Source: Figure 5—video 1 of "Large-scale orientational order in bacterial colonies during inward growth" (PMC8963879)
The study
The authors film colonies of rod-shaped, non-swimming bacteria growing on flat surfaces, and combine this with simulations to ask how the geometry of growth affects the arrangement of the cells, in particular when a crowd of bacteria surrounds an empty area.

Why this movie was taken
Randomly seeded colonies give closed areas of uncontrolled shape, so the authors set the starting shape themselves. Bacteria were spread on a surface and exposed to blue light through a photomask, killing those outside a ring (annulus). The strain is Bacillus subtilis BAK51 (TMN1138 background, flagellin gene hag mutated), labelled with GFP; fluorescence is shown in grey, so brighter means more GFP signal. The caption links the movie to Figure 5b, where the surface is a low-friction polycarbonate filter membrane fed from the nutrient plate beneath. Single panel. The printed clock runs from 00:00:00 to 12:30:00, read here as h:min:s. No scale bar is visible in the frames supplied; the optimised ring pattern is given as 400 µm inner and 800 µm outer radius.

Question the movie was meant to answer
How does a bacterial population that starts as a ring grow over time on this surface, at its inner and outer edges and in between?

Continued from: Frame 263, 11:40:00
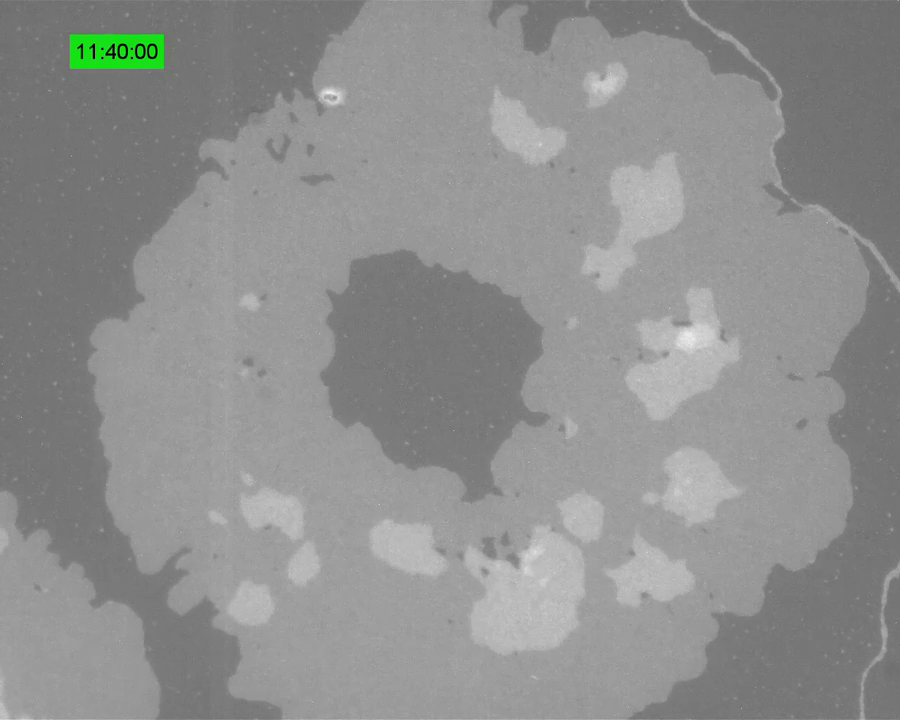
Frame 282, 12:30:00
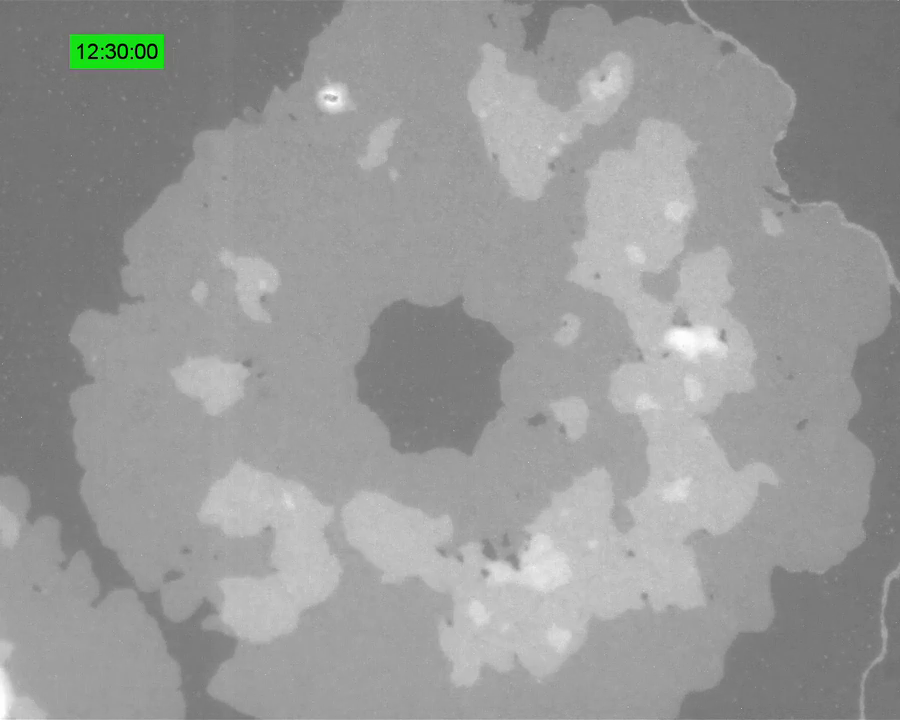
The ring now grows inward, outward and upward at once. The hole loses about half its area again and rounds up as cells fill the lower notch and seal off the right cleft, trapping a small pocket. Its area falls at a nearly constant pace while the rim shortens, so the rim speeds up, as expected when a steady supply of new cells must cross an ever shorter edge. Rounded lobes advance and meet at pointed cusps, and the inner edge moves two to three times as far as the outer edge. Converging cells are probably compressed along the rim and stretched toward the hole's centre, which would tend to turn rods to point inward; in the same study's high-magnification movie of this strain, rods around a closing gap do mostly point into it. Outward growth should instead stretch cells along the outer rim. Here rod orientation remains unresolved.

Second-layer patches enlarge and fuse into a nearly continuous tract through the right and lower sectors, from about an eighth to over a quarter of the sheet, with many more third-layer cores. A new patch appears at the upper left after its gaps fill, supporting confluence as a prerequisite there. A single-layer belt still borders the hole, consistent with pressure falling toward a free edge, while pockets beside stacks persist.

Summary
Flagellin-less *B. subtilis* spreads only when growing, dividing rods push their neighbours. At 00:00 the living ring is about 500 separate patches, probably small clones, facing many directions. They expand in place and merge into branched networks by 03:30, so gaps absorb the growth and both ring edges barely move. By 08:10 the dense right and lower sectors are nearly confluent, whereas the sparse upper left is still open. Dense sectors then push both fronts outward and into the hole. From 09:30, patches appear whose signal approaches twice that of the sheet, as expected of crowded cells stacking into a second layer. By 12:30 the upper left has also filled, the second layer covers over a quarter of the sheet with brighter, probably three-layer cores, and the hole keeps only about a sixth of its original area. Covered area doubles about every two and a half to four hours, mostly near three, with no late acceleration (the colony is partly cropped at the end). Late edge advance therefore needs no faster division, only the loss of internal gaps.

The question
The movie answers how the population grows clearly, but how cells are arranged not at all. In between the edges, clones fill gaps first (00:00 to 08:10), then cells stack upward (from 09:30), mainly midway between the two edges. The outer edge starts ragged, absorbs its projecting clones and becomes a lobed front spreading into open space. The inner edge becomes continuous and closes in as rounded lobes meeting at cusps; the hole rounds up but is still open at 12:30. From 09:40 to 12:30 the inner edge advances nearly twice as far as the outer. From about 10:00 the hole loses area at a nearly constant rate, so its rim speeds up as it shortens. Inward growth should tend to turn rods toward the hole's centre and outward growth should align them along the rim. Single rods are unresolved here, although the same study's high-magnification movie shows them pointing mostly into a closing gap.

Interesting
1. Many pockets stay fixed to the membrane while the inner rim moves far away, and about half of the second-layer patches start beside one. Cells probably flow around membrane flaws or debris and are squeezed upward there. The fixed positions and the association are clear, the cause is not. In the study's high-magnification movie a second layer likewise starts a few cell lengths from a lasting pocket. Imaging the membrane before seeding, with beads marking flaws, would test this.

2. At 12:30 a wide single-layer belt surrounds the hole although growth converges there. Pressure may be lowest at the free rim and highest midway across the ring, where inward and outward flow should part, or the belt's cells may simply be younger arrivals in crowded territory. I am confident of the belt, less so of pressure. Tracking flow, varying friction and imaging through closure would test whether stacking follows once the hole is gone.

3. At the upper right, the front meets the thin bright line at about 10:30. No cells visibly spread beyond it by 12:30, but the line is pushed outward in two lobes. Specks are also largely absent beyond it, so it may be the edge of the inoculated liquid, acting as a yielding barrier. The displacement is clear, the identity a guess. Longer filming, or a deliberately placed liquid edge, would test this.

